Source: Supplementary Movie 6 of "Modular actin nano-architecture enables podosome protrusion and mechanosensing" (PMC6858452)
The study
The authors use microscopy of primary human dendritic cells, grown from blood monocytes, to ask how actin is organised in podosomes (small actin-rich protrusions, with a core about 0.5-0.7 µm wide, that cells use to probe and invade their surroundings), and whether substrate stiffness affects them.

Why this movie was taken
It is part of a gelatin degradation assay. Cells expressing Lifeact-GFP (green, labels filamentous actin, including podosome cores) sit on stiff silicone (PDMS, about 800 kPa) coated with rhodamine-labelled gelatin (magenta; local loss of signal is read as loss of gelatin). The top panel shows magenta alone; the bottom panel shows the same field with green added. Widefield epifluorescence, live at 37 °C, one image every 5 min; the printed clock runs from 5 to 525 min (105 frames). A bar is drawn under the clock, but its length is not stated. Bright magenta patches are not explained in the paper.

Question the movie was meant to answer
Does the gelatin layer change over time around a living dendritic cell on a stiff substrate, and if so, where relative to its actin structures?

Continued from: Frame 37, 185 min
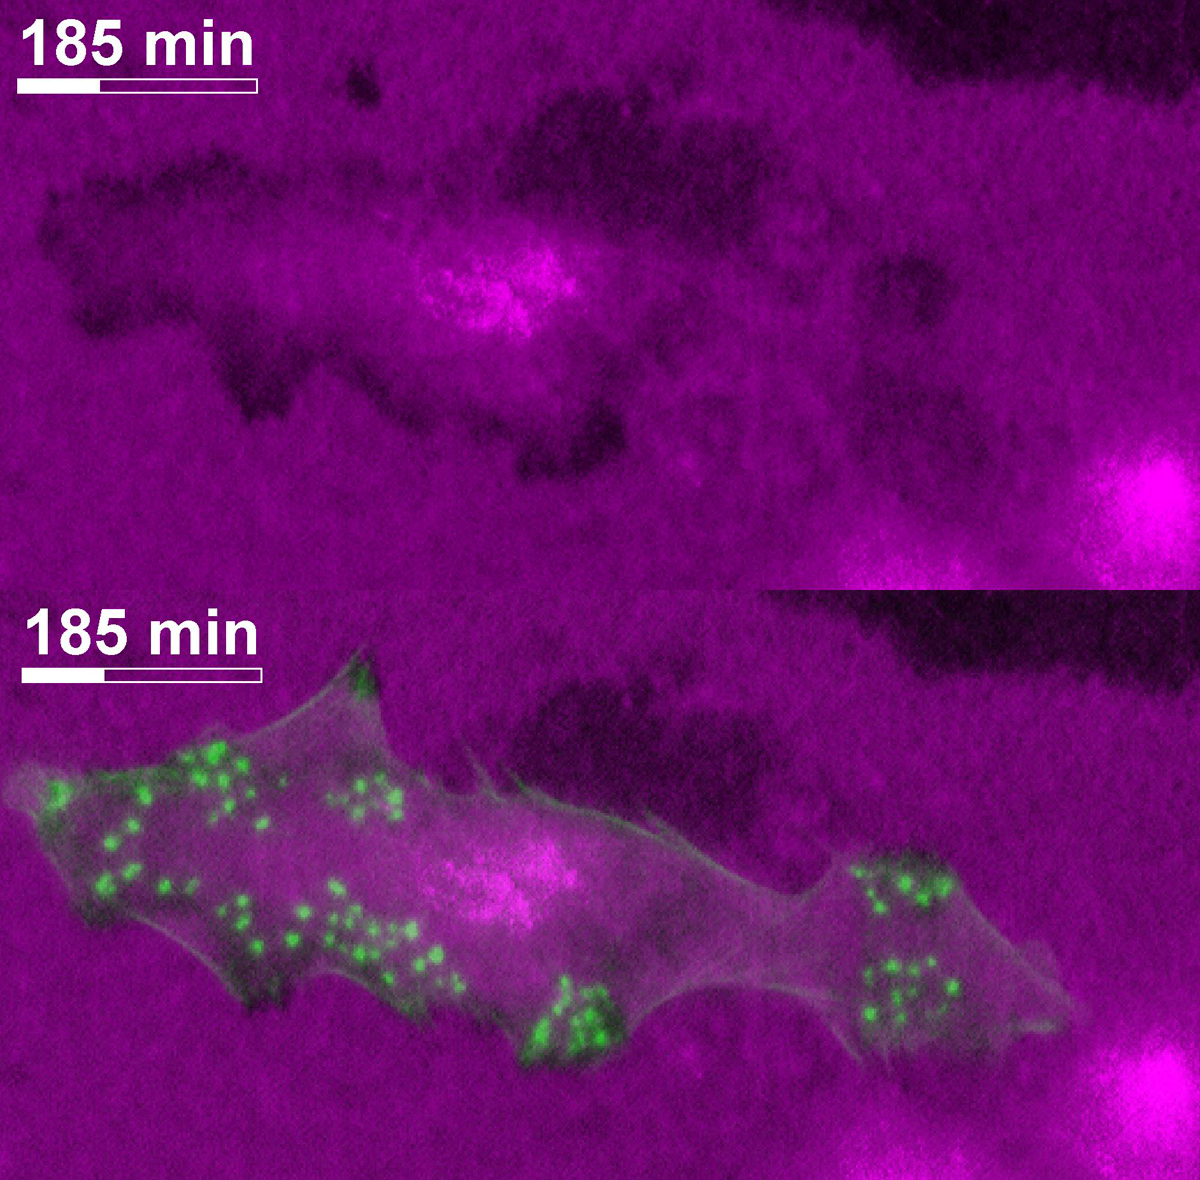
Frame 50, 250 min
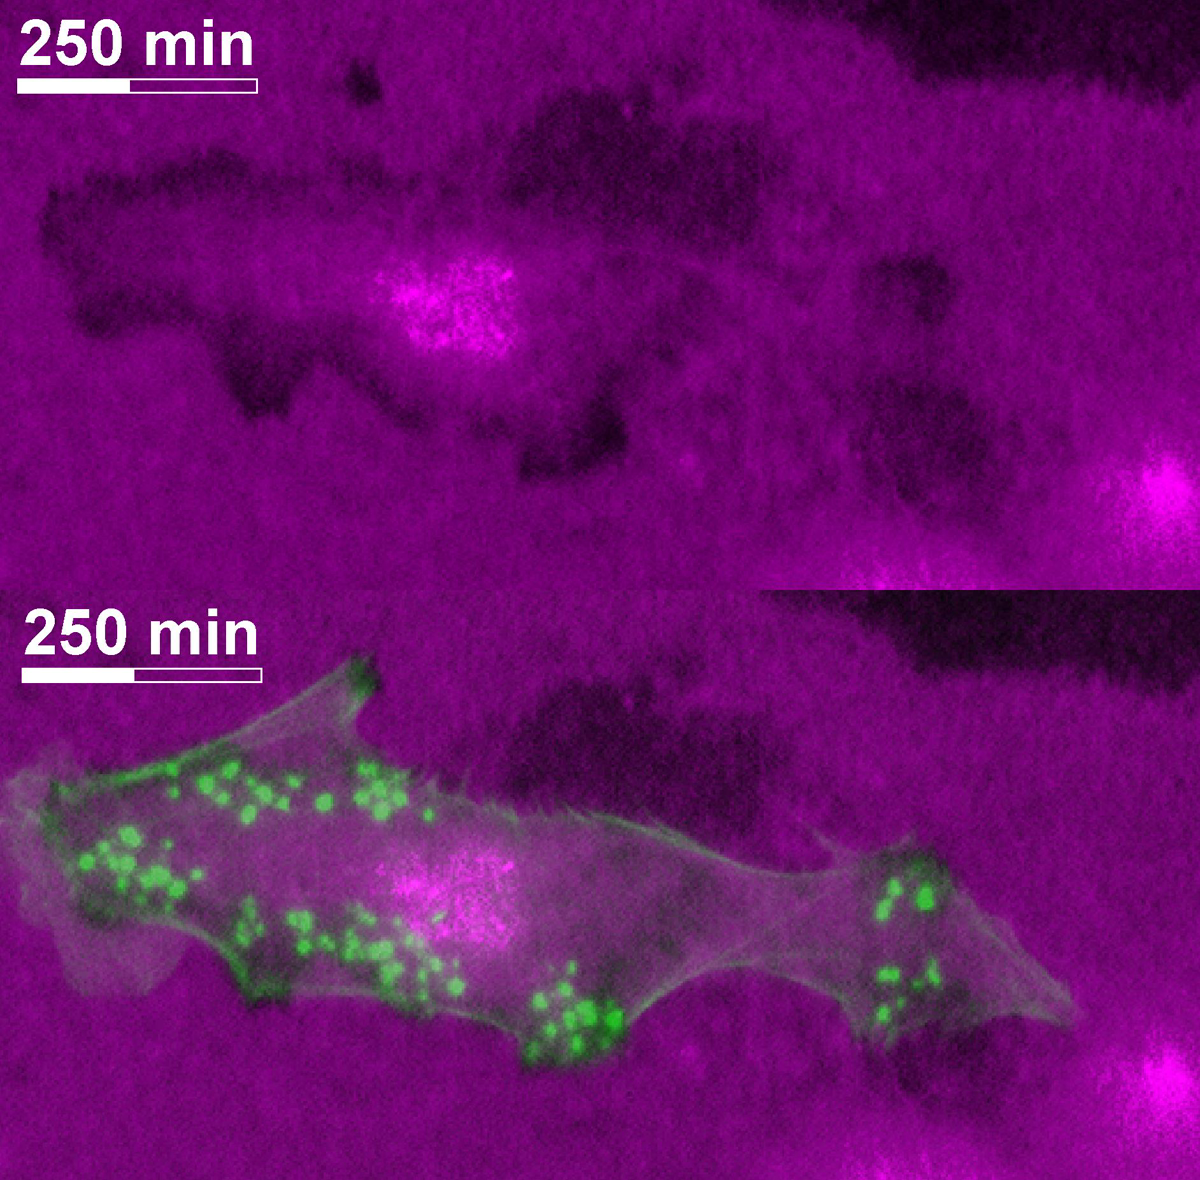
The dendritic cell redistributes its actin while keeping most of its adhesion territories. At the broad end, cores first spread along the margin (205 min), then gather further inside without clearly increasing in number. By 250 min a wide, podosome-free veil, probably a lamellipodium, extends over gelatin that is still intact, so protrusion alone does not visibly clear the coat. Along the upper side, a straight actin bundle strengthens toward the pointed tip as cores settle inward, suggesting tension between anchored points.

The far-end clusters together fall from about 14 to 10 resolved cores. The cell edge also draws back from part of the lower far-end hole, yet this uncovered gelatin stays dark, strengthening the case for lasting removal over shading by the cell. The hole looks deeper, but weaker glow from the neighbour contributes.

Loss becomes clearer along the outer edge of the cluster beside the nucleus, nearly joining the upper border, while older lower-margin holes change little. The perinuclear gelatin moves back toward the broad end, mainly after 240 min, so its earlier shift was not a lasting relocation.

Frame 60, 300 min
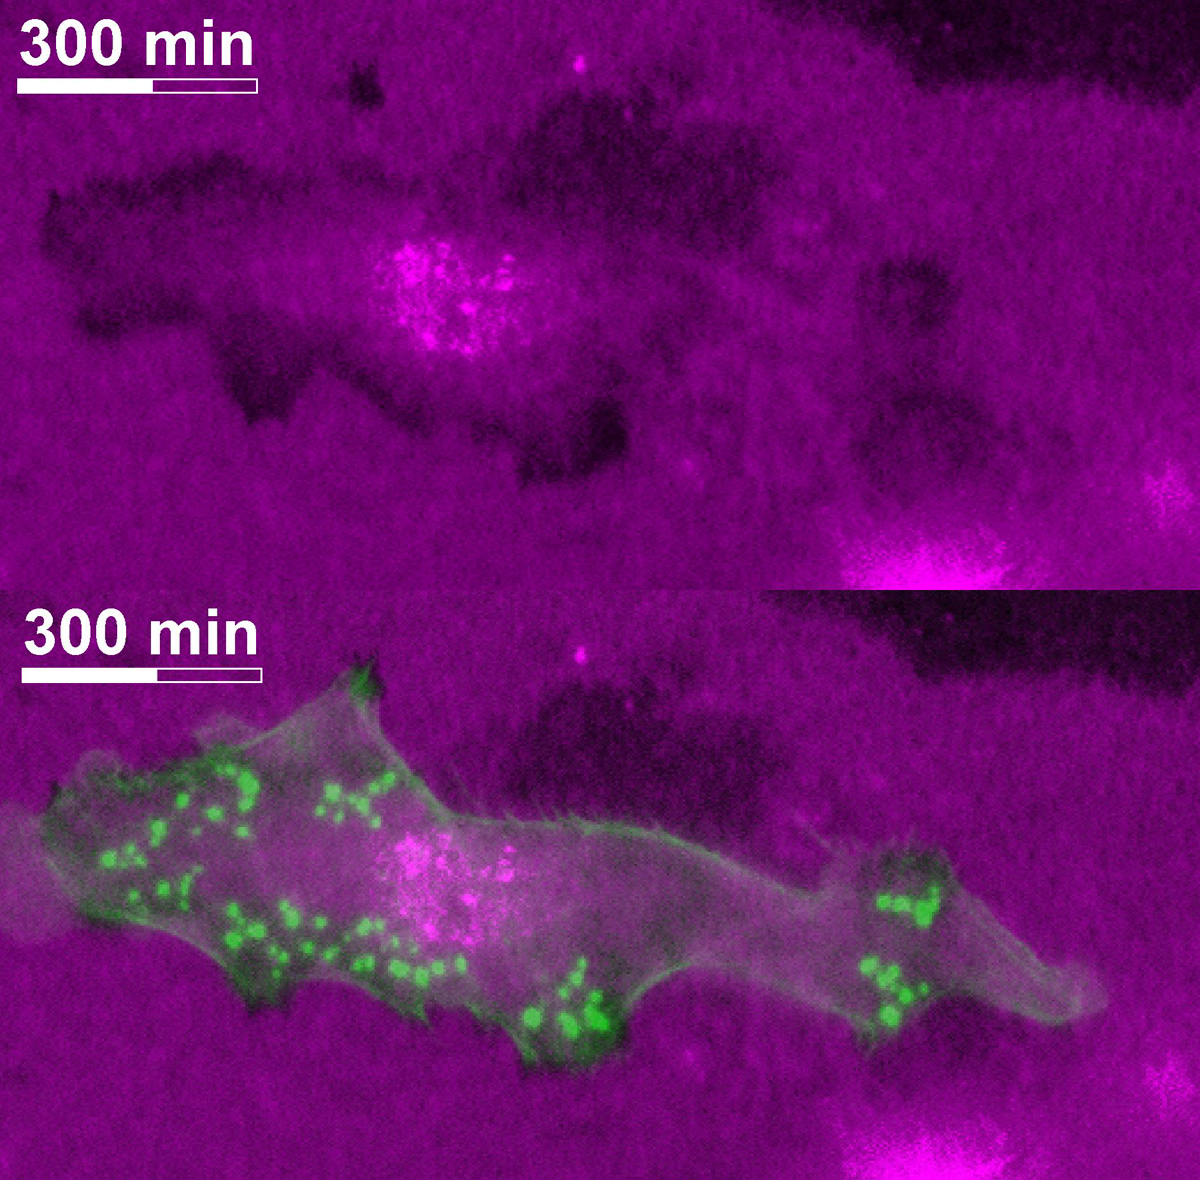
The dendritic cell now remodels its podosomes faster than the gelatin beneath them changes: the established holes barely grow while the cores move. At the broad end, upper-margin cores regroup into an arc by 290-300 min. The compact cluster beside the nucleus loosens into fewer, scattered cores after 275 min, and the adjoining edge fills the notch below the pointed tip, becoming a curved, actin-lined border probably held under tension.

The broad veil at 250 min is gone by 260-265 min. Veils spread again at 270 min, withdraw by 275 min, return by 285 min and reappear elsewhere at 300 min. These look like repeated lamellipodial probes that do not last. The far-end clusters, which had lost cores, become denser again.

The lower far-end hole looks shallower, probably because glow from gelatin-rich material approaching below masks it. Perinuclear gelatin resolves into larger puncta, consistent with vesicle clustering or fusion, or a focus change.

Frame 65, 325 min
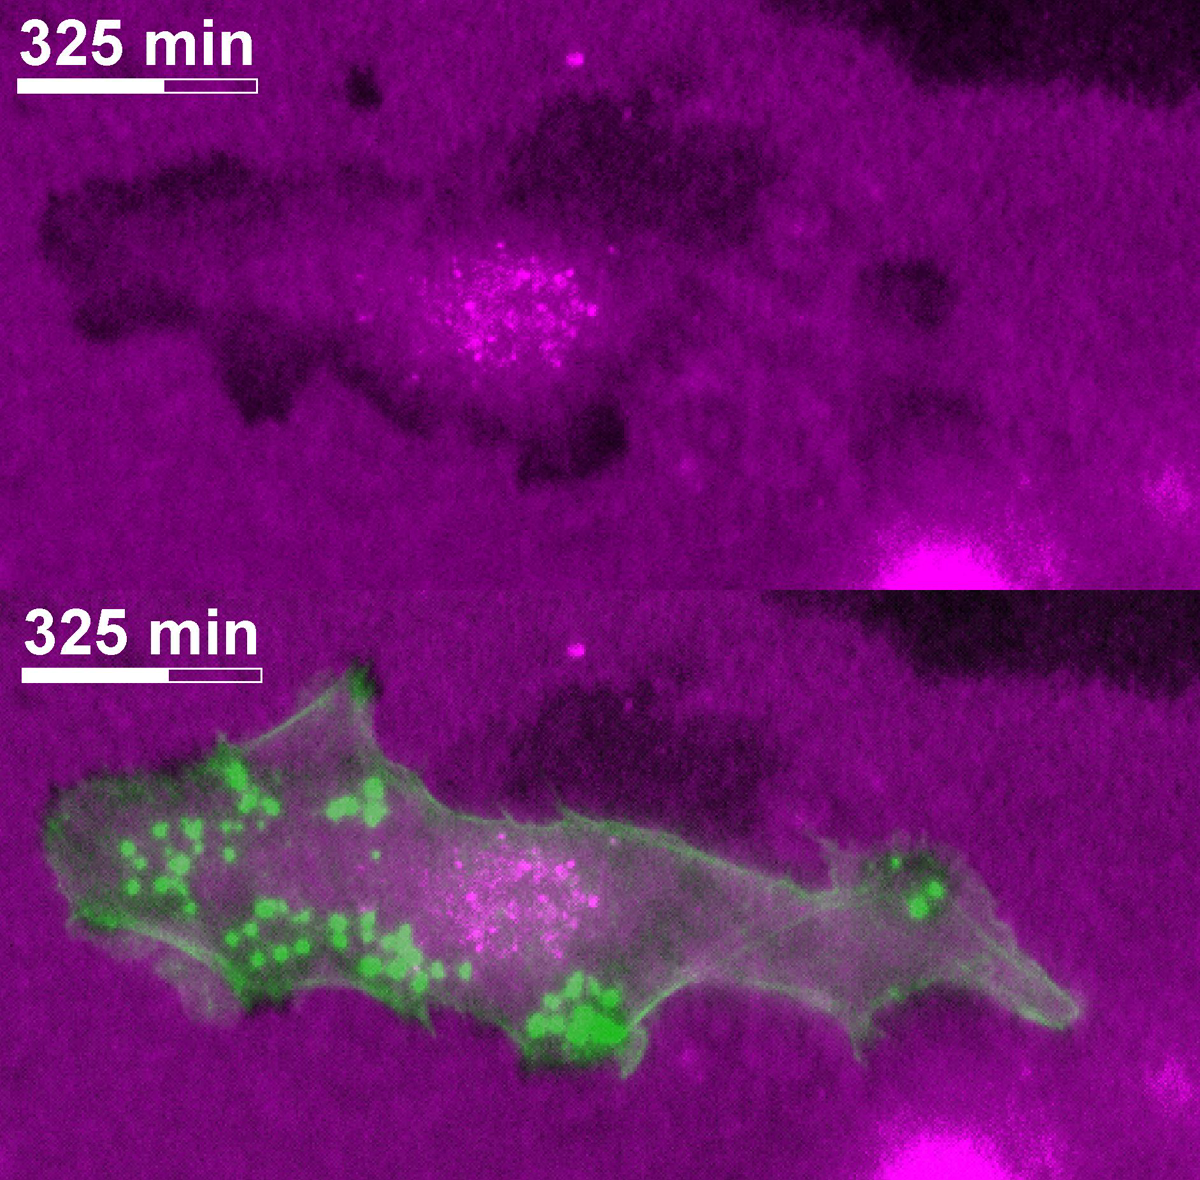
The dendritic cell now dismantles much of its far-end adhesion, so the recovery there at 300 min was brief. The lower far-end cluster still has several cores at 310 min, thins through 315-320 min and is gone by 325 min, leaving a sharp spike between concave, actin-lined edges. The spike is probably a residual adhesion under tension. The upper cluster shrinks to about three cores, yet the gelatin loss beneath it persists, again showing that the gap does not need a full cluster above it. The gelatin-rich body below brightens as the lower cluster disassembles; this may be coincidence, and its glow increasingly hides that hole.

Podosomes instead crowd over the darkest lower-margin hole, which hardly enlarges. Cores across the cell look larger and partly merged at 325 min, so focus or exposure may exaggerate this. The perinuclear gelatin shifts steadily toward the far end as more separate puncta, consistent with vesicles moving, perhaps with the nucleus. Veils at the broad end keep appearing and withdrawing.

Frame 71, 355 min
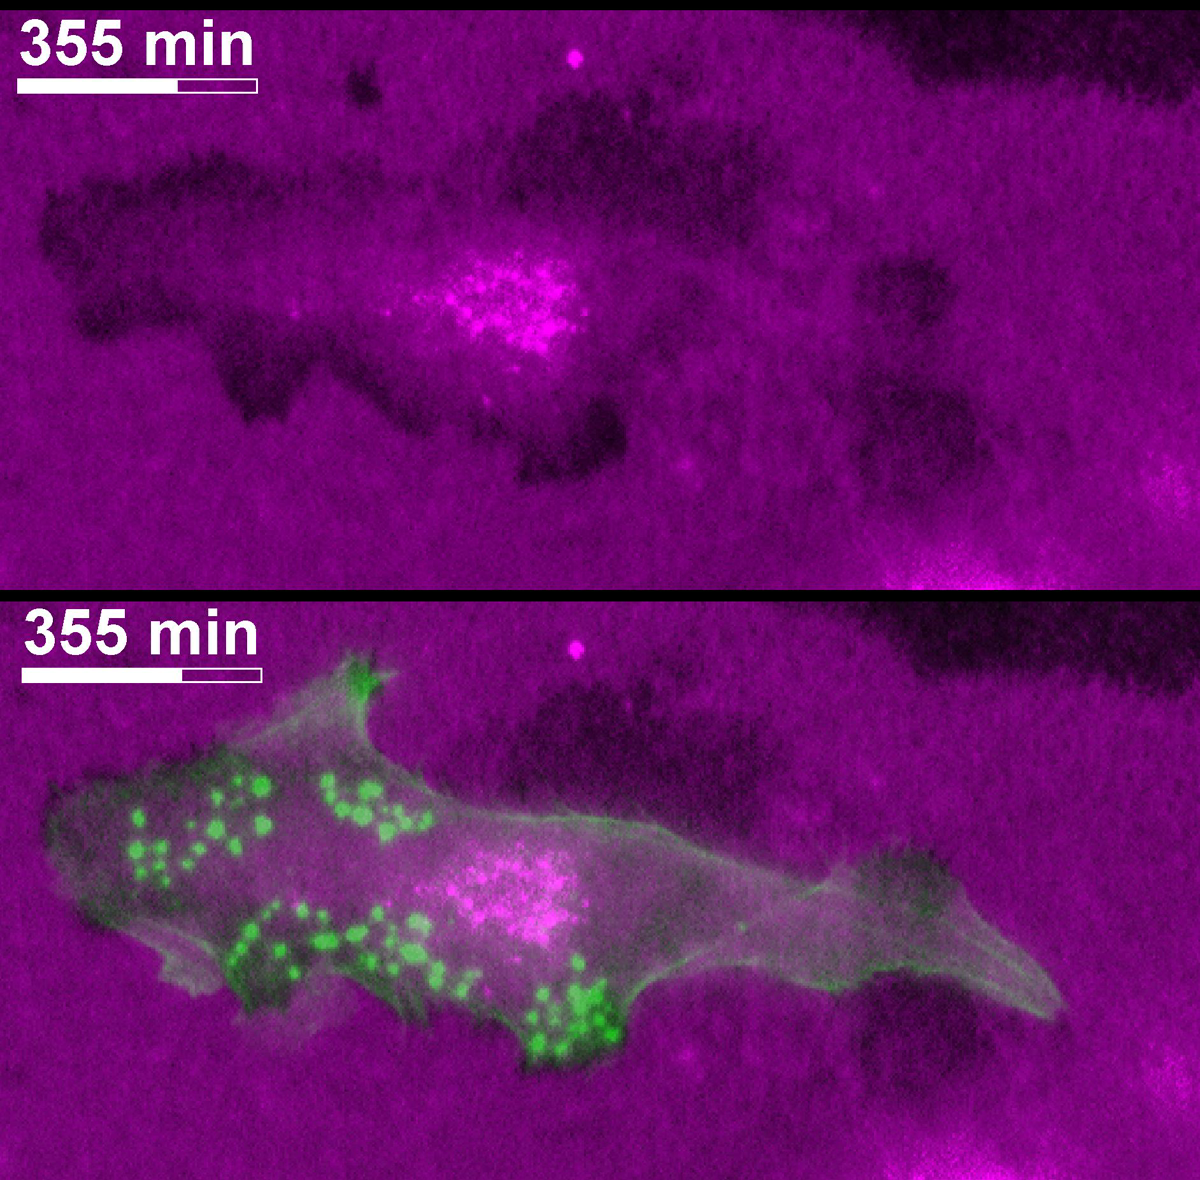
The dendritic cell finishes dismantling its far-end podosomes, and the gelatin there keeps the record. The upper cluster shrinks from about three cores to one by 335 min; that core fades after 345 min to a faint dot at 350 min and is gone by 355 min. The residual spike persists through 350 min and is absorbed into a smooth concave edge by 355 min, as expected if its anchor released under tension. The lower hole now lies largely outside the cell but remains dark, which argues strongly for lasting gelatin removal. It looks deeper mainly because the gelatin-rich body recedes and its glow fades.

Adhesion persists elsewhere. Cores at one lower-margin site rearrange into an arc around the inner side of the existing hole, while the crowded cluster resolves into separate cores from 330 min, so its merged look was partly a passing focus or exposure effect. Brief veils, including one past the pointed tip at 345 min, leave the gelatin intact. The perinuclear puncta compact without continuing toward the far end.

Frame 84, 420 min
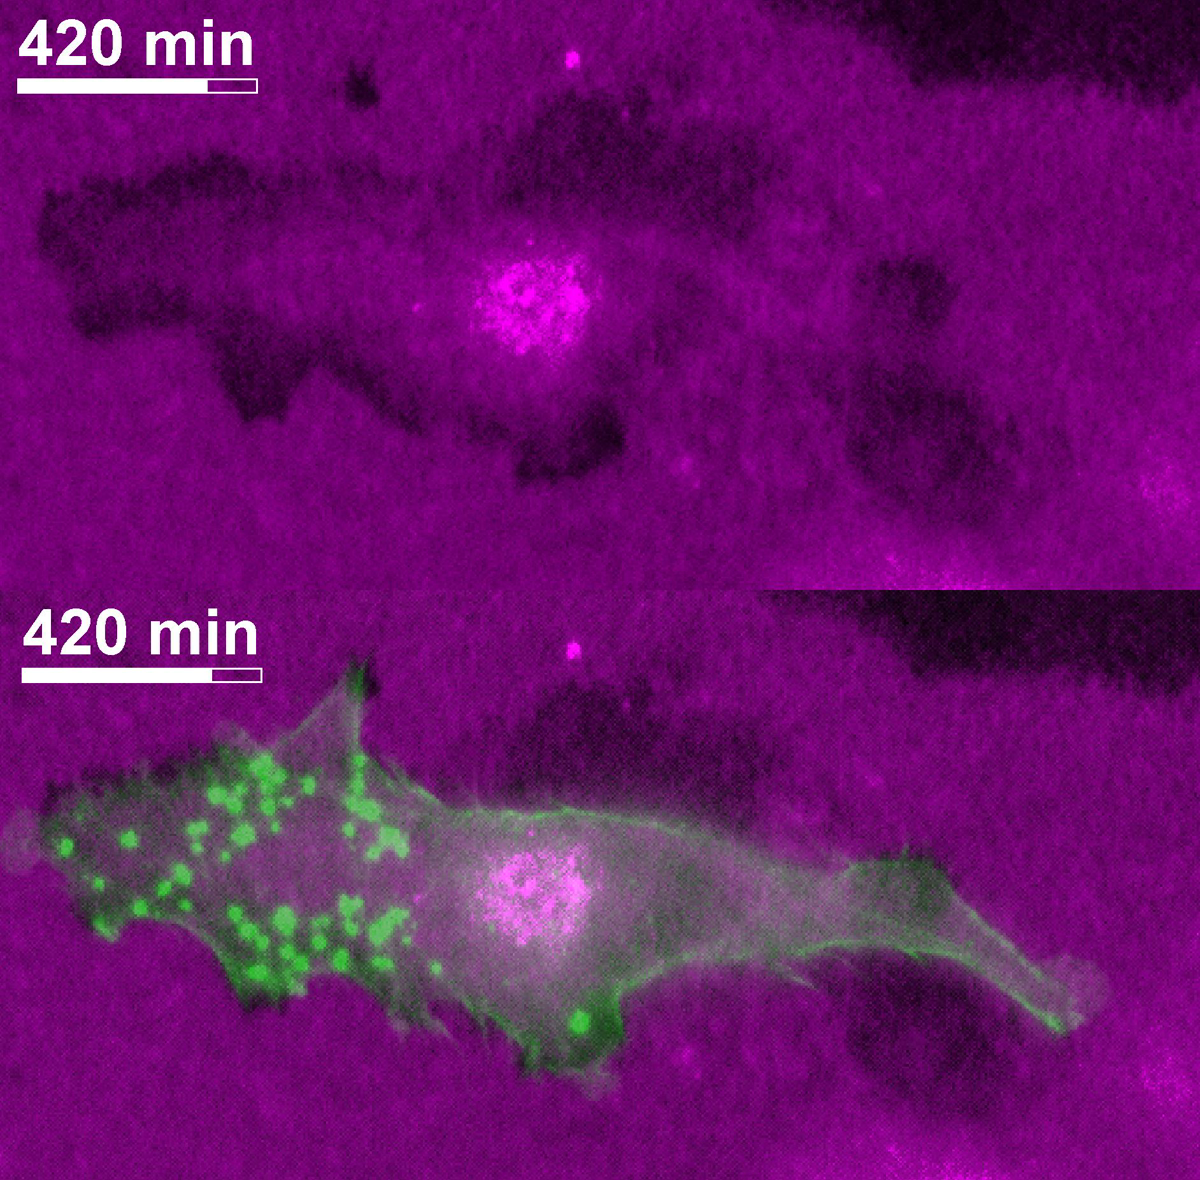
The dendritic cell is dismantling the podosome cluster over its darkest lower-margin hole and now keeps nearly all its cores in the broad end. The crowded site still holds many cores at 375 min, then thins from 385 min to a short row by 410 min and a single large core by 415-420 min. The cores linking it to the rest of the lower band are mostly lost by 400 min. Diffuse and filamentous actin remains at that margin, so podosome loss has not yet made the edge let go. The hole neither refills nor clearly grows; its signal is already about as low as in the large bare area away from the cell, so little gelatin can be left in it to lose.

At the broad end, cores keep rearranging, and the cluster below the pointed tip shrinks by 375 min before recovering as a line. The perinuclear gelatin patch rounds up and drifts slightly toward the far end. Lifeact haze around it keeps increasing, but it has been rising since about 100 min, hours before this cluster dissolved. Growing reporter expression could explain that steady rise; a thickening cell body may add to it.

The lower far-end hole looks broader although no podosomes lie above it; receding glow from the gelatin-rich body is the likelier cause than new digestion.

